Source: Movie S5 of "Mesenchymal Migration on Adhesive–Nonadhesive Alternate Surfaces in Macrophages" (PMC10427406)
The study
The authors put freshly isolated primary peritoneal macrophages (mouse, C57BL/6) on glass micropatterned with adhesive fibronectin (FN) regions alternating with non-adhesive, protein-repelling PEG regions, film them, and study how they behave on these surfaces and what their actin structures do.

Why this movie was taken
To follow F-actin, and in particular podosomes (small actin-rich adhesion structures), in living cells. Cells are labelled with SiR-actin, a live F-actin probe, and imaged by TIRF microscopy, which shows mainly the part of the cell near the substrate. The display is greyscale and appears inverted (darker = more signal). Three panels side by side, Part I, II and III, show different cells, each with its own clock starting at 0 min; the last printed times are 41, 45 and 76 min. Scale bars 5 µm. No drug is mentioned. Which areas are FN and which PEG is not labelled in the frames, and it is unsure which situation in the text each panel shows.

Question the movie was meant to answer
How does the F-actin signal, including any podosomes, change in space and time as cells change shape or position on the patterned surface?

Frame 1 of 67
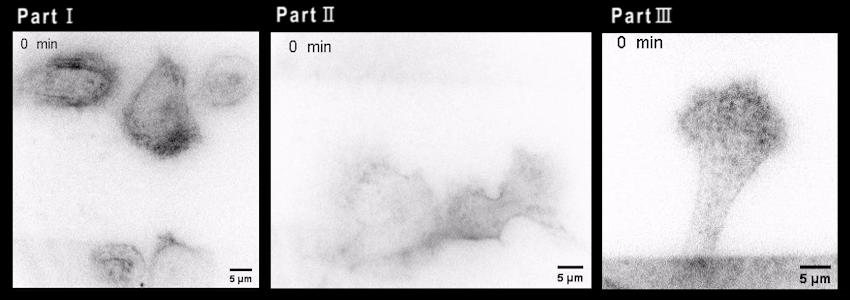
These primary peritoneal macrophages move by pushing out their edge with branched actin, gripping the substrate through integrins, and pulling in the rear with myosin. Macrophages elsewhere also build podosomes: short-lived, Arp2/3-driven actin cores about half a micrometre wide, ringed by integrins and adaptors such as vinculin and talin, which attach the cell and probe or degrade the surface. Fibronectin offers integrin ligands and PEG should withhold them, so the pattern tests where the cells can build and keep such structures. SiR-actin in TIRF reports F-actin near the glass, so a fading signal could mean either disassembly or membrane lifting away.

At the start, the cells are already polarised to different degrees. In Part I, the central macrophage concentrates F-actin at its broad end, facing the cell-free gap, while its elongated neighbour carries curved actin bands along its periphery. In Part II, the cell or touching cells have weak, diffuse F-actin and concave edges, suggesting tension between attachment points. In Part III, the macrophage spreads a broad, ruffled head at the end of a tapering stalk that reaches a straight-edged zone, probably a pattern border. F-actin is dense and punctate in the head and sparse in the stalk; these puncta are candidate podosomes, but one noisy frame cannot establish their identity or turnover.

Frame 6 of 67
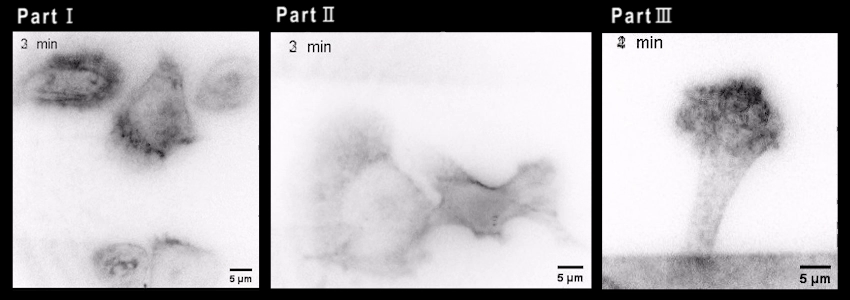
Within minutes, these macrophages redistribute actin toward particular edges, with little net travel. In Part III, the head enriches F-actin along its far margin, first as puncta and then as a dense, folded band, while its outline barely advances and the stalk stays pale. That local rise argues against a general brightness change; Arp2/3-driven assembly is probable, although the membrane settling closer to the glass could add to it.

In Part I, the central macrophage breaks up its compact actin patch into a row of puncta along its broad edge as that edge bulges to one side, so it seems to be reorienting its front. The puncta are podosome-like, but actin alone cannot separate them from small ruffles.

Part II now reads as two cells: a cleft opens between them as one spreads a faint, diffuse lobe and the other gains basal F-actin, with a sharp actin line along its concave edge. Such an arc probably carries actomyosin tension between adhesions.

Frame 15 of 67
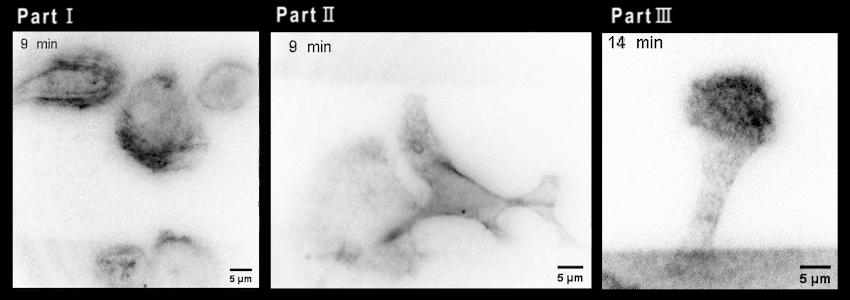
In Part I, the central macrophage builds its new front in two steps. A thin, actin-poor lamella first spreads beyond the row of puncta, which merges into a continuous arc by about 5 min. Dense F-actin then fills the lamella by 6-7 min, before loosening into streaks and arcs at 9 min. Protrusion followed by Arp2/3-driven thickening, then actomyosin bundling, would fit, though closer membrane contact could add to the peak. The puncta's quick merging weakens the podosome reading.

In Part II, the macrophage with the sharp actin arc pushes an arm up along its neighbour, filled with small puncta and ring-like actin. Its body narrows and its edges grow more concave, so tension probably rises between fewer anchor points, while the neighbour's faint lobe pulls back.

In Part III, the head becomes more compact instead of advancing. Its marginal band gives way to scattered puncta by 10 min, then actin concentrates toward one flank, indicating internal remodelling on a held position.

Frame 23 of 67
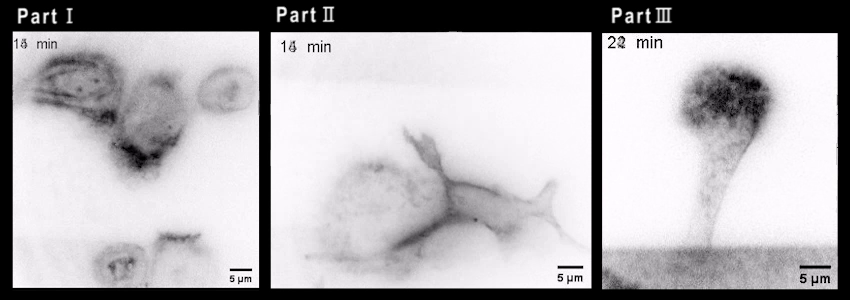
In Part I, the central macrophage repeats its protrusion cycle. It withdraws the actin streaks on one flank and compacts its front into a dense arc by 12 min, then spreads a faint, actin-poor lamella beyond that arc by 14 min. Thin protrusion ahead of a retained actin band fits Arp2/3-driven edge growth from a contractile base. Its elongated neighbour extends a protrusion toward it, with a dense actin patch at the tip, perhaps prompted by contact.

In Part II, both macrophages pull in. The punctate arm shrinks to a thin, ragged, actin-dense remnant, and the sharp arc at its base fades after 11 min, so adhesion and tension there probably drop. A dense actin bar in the same cell's tail persists, which suggests that this end still holds. The neighbour keeps withdrawing its lobe into a rounder outline, covering roughly 30% less area than at 9 min, and the cleft closes because the two bodies press together.

In Part III, the head barely advances; its flank-heavy actin redistributes into coarse clusters, while the stalk narrows at the border and sharpens one concave edge, suggesting tension on a persisting rear attachment.

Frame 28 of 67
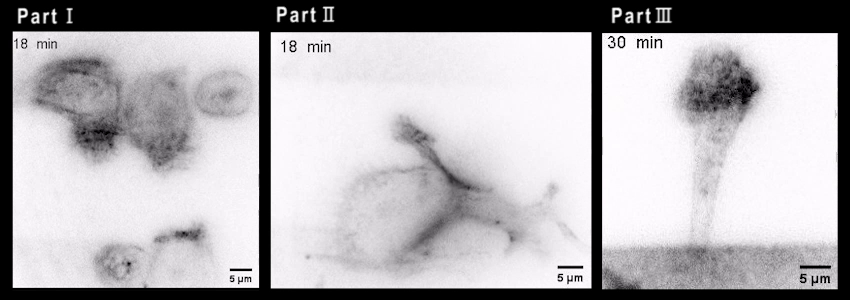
In Part I, leading activity shifts between the two touching macrophages. The central cell draws its front back into a dense wedge by 16 min, then aligns the actin into a straight, taut-looking bundle along the flank facing its neighbour. By 18 min that bundle has dispersed into a loose punctate mesh, as expected if contractile tension releases and branched assembly resumes. The neighbour meanwhile grows its small contact patch into a fan-shaped protrusion beyond its straight peripheral band, with fine radial streaks ahead of a transverse row of puncta. This resembles the central cell's earlier front; the puncta could be new podosomes, but are still too brief to tell.

In Part II, the thinned arm regrows: its tip swells into a punctate paddle, and a sharp actin arc runs from it into the body, suggesting renewed adhesion under tension. A single compact actin dot, followed from about 9 min, has glided some 7 µm inside this cell's body, which fits a probe aggregate or vesicle better than a podosome fixed to the surface.

In Part III, the head concentrates actin on one flank and advances about 2.5 µm by pushing out a pale bulge at its far end, while the stalk stays attached and its sharp concave edge softens.

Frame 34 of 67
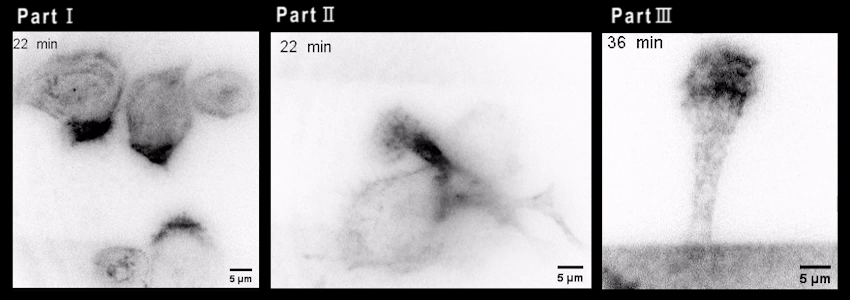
In Part I, both macrophages now compact their fronts almost together. The elongated neighbour's fan thickens from 19 min and loses its radial streaks, becoming a dense, blunt wedge by 21 min. The central cell gathers flank actin as its front narrows to a point, then forms a dense cap by 22 min, when a gap opens between them. Actin densifies while the protrusions shorten, so contraction and inward flow probably add to new assembly. The neighbour's front puncta merge instead of persisting, weakening their podosome reading.

In Part II, the paddle widens and its neck gains a dense actin patch, while the body's long arc and concave edge fade. The long actin bar in its tail also dissolves from 19 min. This cell probably shifts its adhesion and assembly toward the arm; a very faint new lobe also spreads beside it.

In Part III, the head's advance stalls, with only about half a micrometre gained. Flank actin redistributes into a band across its base by 32-34 min, then breaks into coarse clusters, with the stalk still attached.

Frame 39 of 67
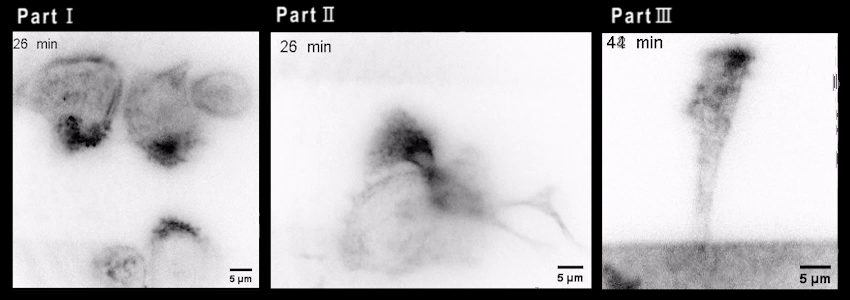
The macrophages loosen compact actin and reshape their fronts. In Part III, the head starts to give way: it leans and narrows from about 15 to 11 µm while its tip stays put, and the dense actin at its base breaks into coarse clusters by 42 min. These clusters fade, leaving one far corner as the densest part by 44 min. Total head signal drops by about 40% and the corner does not gain, so the focus there reflects actin loss elsewhere rather than a new front. Disassembly or membrane lifting could explain this. The stalk thins but still reaches the border.

In Part I, the elongated neighbour opens its wedge into a curved group of distinct puncta by 25-26 min, as a taut bundle sharpens along the flank facing the central cell. These are its clearest podosome candidates so far, but their lifetimes and adhesive rings remain unresolved. The central cell's cap relaxes into a rounder, diffuse front.

In Part II, the paddle broadens into a dense fan as the neck patch disperses, supporting a shift toward the arm. The faint lobe beside it collapses into hazy folds, probably for want of stable adhesion.

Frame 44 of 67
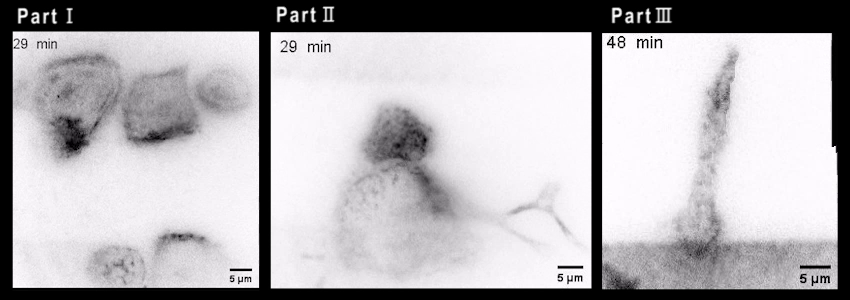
In Part III, the macrophage reverses its polarity: it gives up its far head and builds a new actin-rich end at the pattern border. The corner actin fades by 46 min, clusters behind it briefly outlast it, and the head narrows to a spindle by 48 min while the border end swells into a foot. The foot's local gain argues against general dimming; it probably grips better there, while weakened adhesion lets the head collapse.

In Part I, the elongated neighbour's puncta crowd into a dense wedge within about 2-3 min, so they stop being separable far sooner than the roughly 10 min mean lifetime of podosomes in cultured human macrophages (PMC5802837). The central cell flattens its front into a straight actin band between sharp corners, consistent with an actomyosin cable strung between adhesions.

In Part II, the paddle rounds up and resolves into scattered puncta on a narrowed neck, and faint puncta appear in the neighbour's lobe; both remain podosome candidates.

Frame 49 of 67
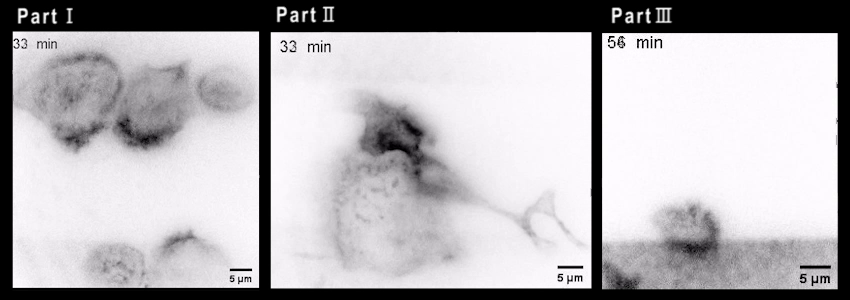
In Part III, the macrophage completes its reversal by losing hold of the far end. The spindle drops from about 31 to 15 µm within roughly 2 min of 48 min, then shortens more slowly until the cell rounds up at the border by 56 min. Fast then slow suggests sudden adhesion failure with elastic recoil, followed by actomyosin contraction. F-actin caps the retracting tip, then gathers along the rim and border, supporting the earlier idea that the foot holds best. The abandoned zone is probably PEG: in other recordings of this study, cells reach out from labelled FN stripes in the same stalked form.

In Part I, the central macrophage bows its straight actin band outward by 31 min and thickens it into a dense arc, closing the gap with its neighbour. Protrusion probably overcame cable tension. The neighbour's wedge shortens into a punctate rim.

In Part II, the paddle turns its scattered puncta into coarse, dense folds and advances about 3 µm, to the edge of the zone opposite. Its neighbour spreads again by 4-5 µm on the side away from it, with sharper dots and short dashes that persist as a group for about 4 min and are now the better podosome candidates.

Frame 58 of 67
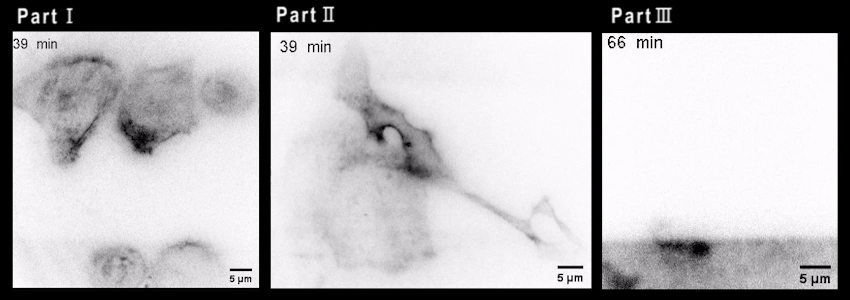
In Part II, the arm-bearing macrophage bridges the gap. A faint, actin-poor extension from its paddle enters the zone opposite by about 35 min and reaches at least 7 µm into it by 38-39 min, while the tail, tightened into a thin strand, stays at the zone where the cell began. Straight background edges suggest that both zones are FN with PEG between, although neither is labelled. The paddle elongates as its coarse folds disperse, and actin sharpens into an arch around a deep notch, with dense foci near its ends, as expected of a contractile cable strung between adhesions. The neighbour's dots and dashes fade, mostly gone by 38 min. The group lasted 8-10 min, but its pattern reshuffles within about 3-4 min, so individual lifetimes look short for podosomes.

In Part III, the macrophage finishes withdrawing: a few clusters outlast the rounded rim at 58 min, then vanish by 64 min, leaving a dense actin band along the border. This strengthens the view that the border side holds better.

In Part I, the elongated neighbour draws its rim into a pointed protrusion, backed by a taut flank bundle. The central cell concentrates its arc at the corner facing that neighbour, and a gap reopens between their fronts.

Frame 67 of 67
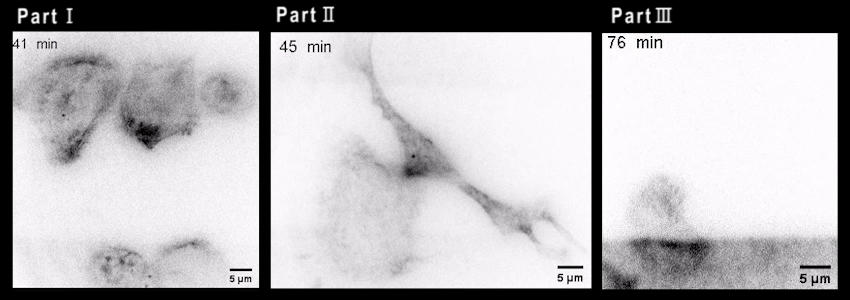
In Part II, the arm-bearing macrophage lets go along its flank and straightens into a spindle that still spans the gap, its thinning front inside the opposite zone and its tail at the first. The notch widens as the actin hook beside it shrinks to a stub by 42 min. A last fine strand spans to the neighbour at 44 min and is gone by 45 min, as that neighbour draws back. Flank attachments probably failed under end-to-end tension, while actin thickens in the tail and a dense patch persists at the remaining contact. The body has not crossed by the last frame. One compact dot holds almost still from at least 41 to 45 min: podosome-sized, but a probe aggregate is possible.

In Part III, the macrophage re-enters the zone it abandoned, so its withdrawal was not final. A rounded, actin-poor lobe appears from 66-68 min, reaching about 6 µm by 70 min and 10 µm by 76 min, as the border band weakens slightly. Its diffuse actin suggests protrusion with loose adhesion.

Part I ends at 41 min and then repeats its last images, so its later stillness says nothing about the cells.

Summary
These macrophages couple branched-actin protrusion, integrin adhesion and actomyosin contraction, and their F-actin reorganises within minutes. In Part I, the central cell spreads thin lamellae and compacts them into dense arcs or wedges (5-7, 12, 16 and 22 min). Its neighbour builds a similar front from 16-18 min, yet neither crosses the cell-free gap by 41 min. In Part II, one cell extends an arm that thins to a remnant by about 14 min, then recovers as a dense paddle by 22 min. The arm sends an actin-poor extension into the opposite zone by about 35 min, so the cell bridges the gap, loses its flank contacts and becomes a spindle by 45 min. In Part III, a punctate head on a stalk advances about 4 µm, mostly between 24 and 30 min. Its actin fades and it narrows by 48 min, while the border end swells. The cell then retracts to the border by 56-64 min and sends out an actin-poor lobe from 66-68 min. Cycles of assembly, contraction and adhesion loss probably drive these changes.

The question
The movie answers this partly. F-actin clearly moves between fronts, flanks and contact sites as the cells change shape: frames 23 and 34 show fronts compacting in Part I, frames 34, 58 and 67 the paddle, bridge and spindle in Part II, and frames 1, 34, 49 and 67 the punctate head, its loss and re-entry in Part III. Podosomes remain unproven. Many puncta merge within 2-3 min; the dots and dashes in Part II (frame 49) last roughly 8-10 min as a group but reshuffle within about 3-4 min, against a mean podosome lifetime near 10 min in human macrophages (PMC5802837). One Part II dot lasts about 9 min or more but glides with the cell body, unlike a fixed adhesion. Straight background edges suggest FN stripes around a PEG gap, as in the study's labelled recordings, but here they are unlabelled. Without adhesion markers, podosome identity stays open, and membrane lifting could mimic actin loss.

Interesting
First, several Part I cells on opposite sides concentrate F-actin on edges facing the gap (frames 23 and 34), and the Part III head, probably over PEG, has more than its stalk. Macrophages may intensify actin where adhesion is poor. The enrichment is clear, its cause uncertain. Labelled FN, varied gap widths and a membrane reference dye would test this.

Second, Part I fronts alternate between thin protrusion and compaction every few minutes without net crossing. This could be a probing cycle in which contraction resets failed adhesion. I am moderately confident of the repetition, less of any rhythm. Faster imaging, kymographs and Arp2/3 or myosin inhibition could test it; in a companion recording, a cell given the Arp2/3 inhibitor CK666 largely withdraws from PEG within two hours.

Third, in Part III the head loses about 40% of its F-actin signal between 36 and 44 min while its tip stays put, and recoil follows only after 48 min. Actin loss may precede detachment. The later lobe and the Part II bridge are both actin-poor, so early extension may use weakly attached protrusion. This rests on two cells. Imaging paxillin or vinculin with interference reflection would separate adhesion loss from membrane lifting.

